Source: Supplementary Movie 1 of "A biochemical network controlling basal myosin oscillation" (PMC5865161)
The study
The authors film the basal side of the follicle cells, the epithelium that surrounds the developing egg chamber in the Drosophila ovary, and ask what controls the behaviour of non-muscle myosin II there. Egg chambers are dissected, kept alive in culture medium and slightly compressed to flatten their curvature.

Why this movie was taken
It follows myosin II together with Rho1, a known upstream regulator of it, in a representative wild-type follicle cell; parts of neighbouring cells may also be in view. Confocal imaging at a basal focal plane, about 1 µm beneath the basal surface. Three panels show the same field: left, merge of Rho1-GFP (green) and MyoII-mCherry (red, tagged myosin regulatory light chain); middle, Rho1 alone in grey; right, MyoII alone in grey. Brightness reports the amount of each tagged protein, not its activity. One frame per minute, 19 frames, with the printed clock running from 0' to 18'. Scale bar 5 µm.

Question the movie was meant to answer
Where are Rho1 and myosin II at the basal side of the cell, how does each signal behave over time, and are the two related?

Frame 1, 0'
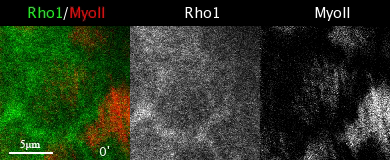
The basal side of each follicle cell carries parallel, stress-fibre-like actin bundles anchored to the basement membrane, and myosin II slides their filaments to generate tension. In other work on mid-oogenesis egg chambers, this basal myosin builds up and disperses every several minutes, cell by cell, and the combined pull acts as a corset that helps the egg elongate. Rho1, when GTP-bound, activates Rho kinase, which promotes phosphorylation of the myosin light chain and so filament assembly. The movie asks whether Rho1 itself accumulates where and when myosin does.

At the start the cells are in different contractile states. The central cell holds little basal myosin, gathered into faint, roughly parallel streaks that probably lie along its actin bundles, while a neighbour at its lower-right is heavily loaded. This mosaic fits pulses that are out of step between cells, though one frame cannot show that. Rho1 is spread more broadly: it is weaker under the middle of the central cell and stronger in a band around its lower and left margins, probably at cell–cell contacts. The myosin-rich neighbour shows no matching Rho1 enrichment, so total Rho1 does not simply mirror myosin here; where Rho1 is active remains unseen.

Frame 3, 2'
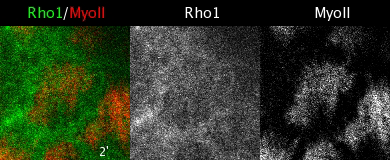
The central cell is entering a contractile phase, loading myosin onto its basal side within two minutes. The signal strengthens at each step and spreads from the faint upper streaks into a broad domain reaching the lower-left part of the cell, while the lower middle stays poor in myosin. This is probably cytoplasmic myosin assembling into filaments on existing actin bundles, with the light chain phosphorylated by Rho kinase, though contraction drawing bundles together could add to it.

The cells at the lower edge also gain myosin, whereas the lower-right and upper-right neighbours lose some. These opposite changes support cell-by-cell control and argue against a simple focus shift.

Rho1 does not show a comparable surge under the central cell. Its band along the lower and lower-right margins becomes less distinct and its distribution more even, while the left-hand patch persists. Myosin can therefore rise without an obvious matching build-up of total Rho1; a modest redistribution or local activation remains possible.

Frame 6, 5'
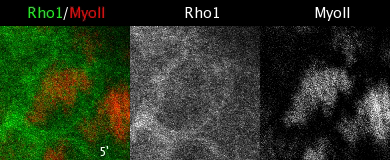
The central cell finishes loading its basal myosin and has just begun to let go. Its signal keeps building after 2' and peaks at 4', with the upper domain about 30% denser than at 2', so net assembly lasts about four minutes. By 5' the upper domain has slipped only slightly, while the arm toward the lower left has already lost about a quarter of its myosin. Assembly and disassembly are probably close to balance, with contraction perhaps also packing the myosin-bearing bundles together. The lower-edge neighbours are ahead: the lower-left one declines from its 2' high through 3' and is almost empty by 4'–5', whereas the bottom one holds until 4' and fades at 5'. The lower-right cell keeps a bright core but steadily loses myosin from its lower lobe.

Rho1 now outlines the central cell as a ring, and part of the cell below as an arc, probably marking lateral membranes at cell–cell contacts. Myosin lies inside this ring, where Rho1 is comparatively low, so the two proteins concentrate in different places. Other work on these cells reports the same layout, with Rho1 and its activity mainly at and near basal junctions, and Rho kinase and myosin in the middle (PMC5399299). A slightly deeper focus would also sharpen the ring, and a small active medial pool remains possible here.

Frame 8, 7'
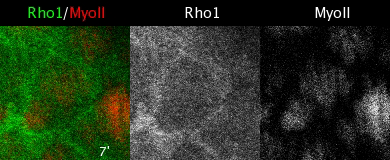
The central cell is now unloading myosin. Its large upper domain dims stepwise at 6' and 7' to well under half its 5' level, leaving a faint, diffuse signal over much the same area. Myosin filaments are therefore probably disassembling in place, perhaps through light-chain dephosphorylation by myosin phosphatase; the underlying actin may thin too, since basal F-actin is reported to pulse along with myosin (PMC4759631). Release is not uniform: the lower-left end of the same cell keeps its myosin and becomes a slightly brighter, compact patch as the bridge to the upper domain empties. This suggests local control of assembly within one cell, although some myosin could also be redistributed between the two regions.

The bottom neighbour also fades, and the lower lobe of the lower-right cell almost empties while that cell's core loses only about a sixth. The opposite change in the lower-left patch argues against bleaching or a general focus change as the sole cause.

Rho1 still outlines the central cell, most clearly at 6'. Its medial level slips by only a few percent while medial myosin halves, and a small focus change could account for that. The surviving myosin patch sits just inside the Rho1-rich lower-left corner, a suggestive proximity, but that Rho1 was already enriched there before the patch strengthened.

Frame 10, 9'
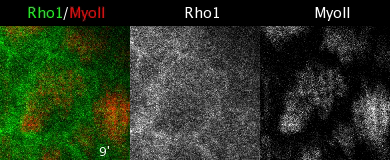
The central cell has passed its trough and begun a second loading phase. Its upper domain is still sparse at 8', then regains myosin by 9', and the bridge to the lower-left patch refills, restoring a continuous arc. The trough was brief and incomplete, with new filaments probably assembling on remaining actin bundles. The lower-left patch never emptied; it gained about a third while the upper domain was at its lowest, and is brightest at 9'. It may have seeded the recovery, or the two regions may simply cycle out of step.

The neighbours along the top edge also load, while the core of the lower-right cell stays steady.

Rho1 loses its sharp ring as myosin returns: the cell outline blurs from 8', and by 9' the medial level is about a tenth higher than at 7'. The margins as a whole do not lose Rho1, so there is no sign that it moves from the edges into the middle. A slightly more basal focus could blur the ring and brighten both medial signals, though the steady lower-right cell argues against focus alone. This single small medial rise therefore cannot be assigned to the myosin cycle.

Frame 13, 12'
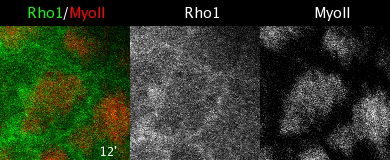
The central cell carries its second loading phase through, and its separate myosin regions merge into one broad domain. The domain regains nearly its full area by 10', as the gaps in the upper part and the bridge to the lower-left close; it then becomes denser, with the upper domain still gaining at 12'. The lower-left patch meanwhile loses its extra brightness and blends in, so the two regions, out of step at 7', now share a similar level. New filaments probably assemble across most of the bundle array, with some myosin perhaps redistributing from the patch. Neighbours at the upper right and lower edge also gain myosin, and the lower lobe of the lower-right cell refills, while that cell's core brightens only slightly.

Rho1 again outlines the central cell at 10' and 12', less clearly at 11', with myosin inside the ring. Its medial level stays flat from 9' while medial myosin rises by about 40%, so this filling needs no further build-up of total Rho1. The left-hand Rho1 patch dips at 11' and is back near its 10' level at 12', a flicker rather than a pulse that follows the myosin.

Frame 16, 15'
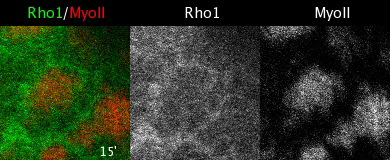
The two ends of the central cell now go opposite ways: the lower-left arm unloads while the upper domain goes on gaining myosin. The arm is still well loaded at 13', weakens at 14' and loses most of its myosin by 15', whereas the upper domain becomes nearly a fifth denser and loses only some of its right margin. At 7' the upper domain emptied and the lower-left end held on, so neither region is a fixed reservoir. Local disassembly in the arm, probably through light-chain dephosphorylation, is the likeliest cause, although myosin passing to the upper domain, or bundles drawing inward, could add to the contrast. Total myosin under the cell barely falls. The upper-right neighbour unloads, mostly after 13', while the bottom cell gains and the lower-right cell stays loaded, again showing cell-by-cell timing.

Rho1 still outlines the central cell, and this ring does not visibly shrink with the myosin domain, so the cell outline has not simply contracted. Medial Rho1 changes by only a few percent, with no rise beneath the growing upper domain. The left-hand Rho1 patch varies but persists beside the myosin, looking more like a lasting local enrichment than a pulse driving each cycle.

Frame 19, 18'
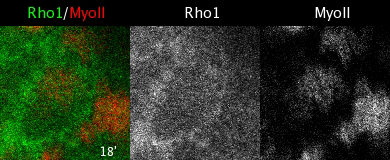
The central cell is now releasing the upper myosin domain that it held at 15'. The domain stays strong at 16', thins from its left flank at 17', and by 18' has lost about a third of its myosin, still well above its 8' low. Unloading therefore began at the lower-left end and reached the upper domain minutes later, probably by filament disassembly in place. This second phase, from 9' to about 16', outlasts the first, so the rhythm is irregular.

The top-edge neighbour also loses myosin and the bottom one fades by 18', while the upper-right cell reloads, mostly at 18', and the core of the lower-right cell stays loaded. These opposite changes argue against bleaching or focus drift as the sole cause.

Rho1 remains higher around the central cell than beneath it, although its ring grows patchier. Its left margin is as bright at 18' as at 15', and its medial level holds steady, while medial myosin falls by about 40%. Release thus needs no matching loss of total Rho1 from either place. Rho kinase, which gathers medially in these cells while Rho1 stays junctional (PMC5399299), could carry the signal inward, or the phosphatase could set the release; this movie shows neither.

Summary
The follicle cells load myosin II onto their basal side and release it repeatedly, each on its own schedule. The central cell starts with sparse myosin streaks at 0' and loads until 4'. Its upper region unloads at 6'–7' while the lower-left end keeps its myosin. After a brief trough at 7'–8', the cell reloads from 9' and forms one broad domain by 12'. The lower-left end then empties, mostly at 14'–15', as the upper domain still gains; the upper domain dims at 17'–18'. Neighbours load and unload at other times, and the core of the lower-right cell stays loaded throughout. Rho1 stays broadly distributed, higher at the cell margins than medially, with a lasting patch on the left. From other work, active Rho1 works through Rho kinase to promote myosin filament assembly on basal actin bundles, and the resulting tension helps elongate the egg. Activity, phosphorylation and tension are not visible here.

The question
The movie answers this partly. Myosin II concentrates medially and cycles: two loadings peak near 4' and 13', the second release still incomplete at 18'. Rho1 is richest at the cell margins, probably at cell–cell contacts, and low but present beneath the myosin; 6' shows this best. Medial Rho1 wanders by about 5% either side of its mean while medial myosin changes more than twofold. It dips slightly at 5'–7' and recovers by 9', but shows no dip in the second release (16'–18'), and its match to myosin is no better than chance. A shared swing of a fifth would have stood out; one of a tenth or less could be missed. So the two favour different places, and total Rho1 does not pulse visibly with myosin. Other work finds Rho1 activity junctional too, but Rho kinase medial (PMC5399299). In a companion movie from this study, medial Rho kinase swings about threefold, one to two minutes ahead of myosin. Rho kinase is thus a better candidate for the pulsing link, though a small active Rho1 pool cannot be excluded.

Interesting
First, the central cell's two ends behave semi-independently: the upper region empties first at 7', the lower-left end at 15' while the upper region gains. Assembly may be controlled in subcellular domains. I am fairly confident of the pattern, less of the cause. Imaging a Rho kinase or active-Rho sensor with myosin, and activating Rho locally with light, would test this.

Second, the lower middle of the central cell stays myosin-poor inside the Rho1 outline, even at 5' and 12'; medial Rho1 is lowest there too. It may lack actin bundles or adhesions, or lie slightly out of focus. My confidence is moderate; co-imaging actin and integrin in z-stacks would help.

Third, the core of the lower-right neighbour never empties, losing only about a quarter by 8'–9', while the lobe joined to it almost empties at 7' and refills. If both belong to one cell, it too is divided into domains; the core may have a longer period, or a sustained state with high Rho kinase or low phosphatase activity. Persistence is clear, but part of this cell is out of view. Longer, wider movies and acute Rho kinase inhibition could distinguish these.

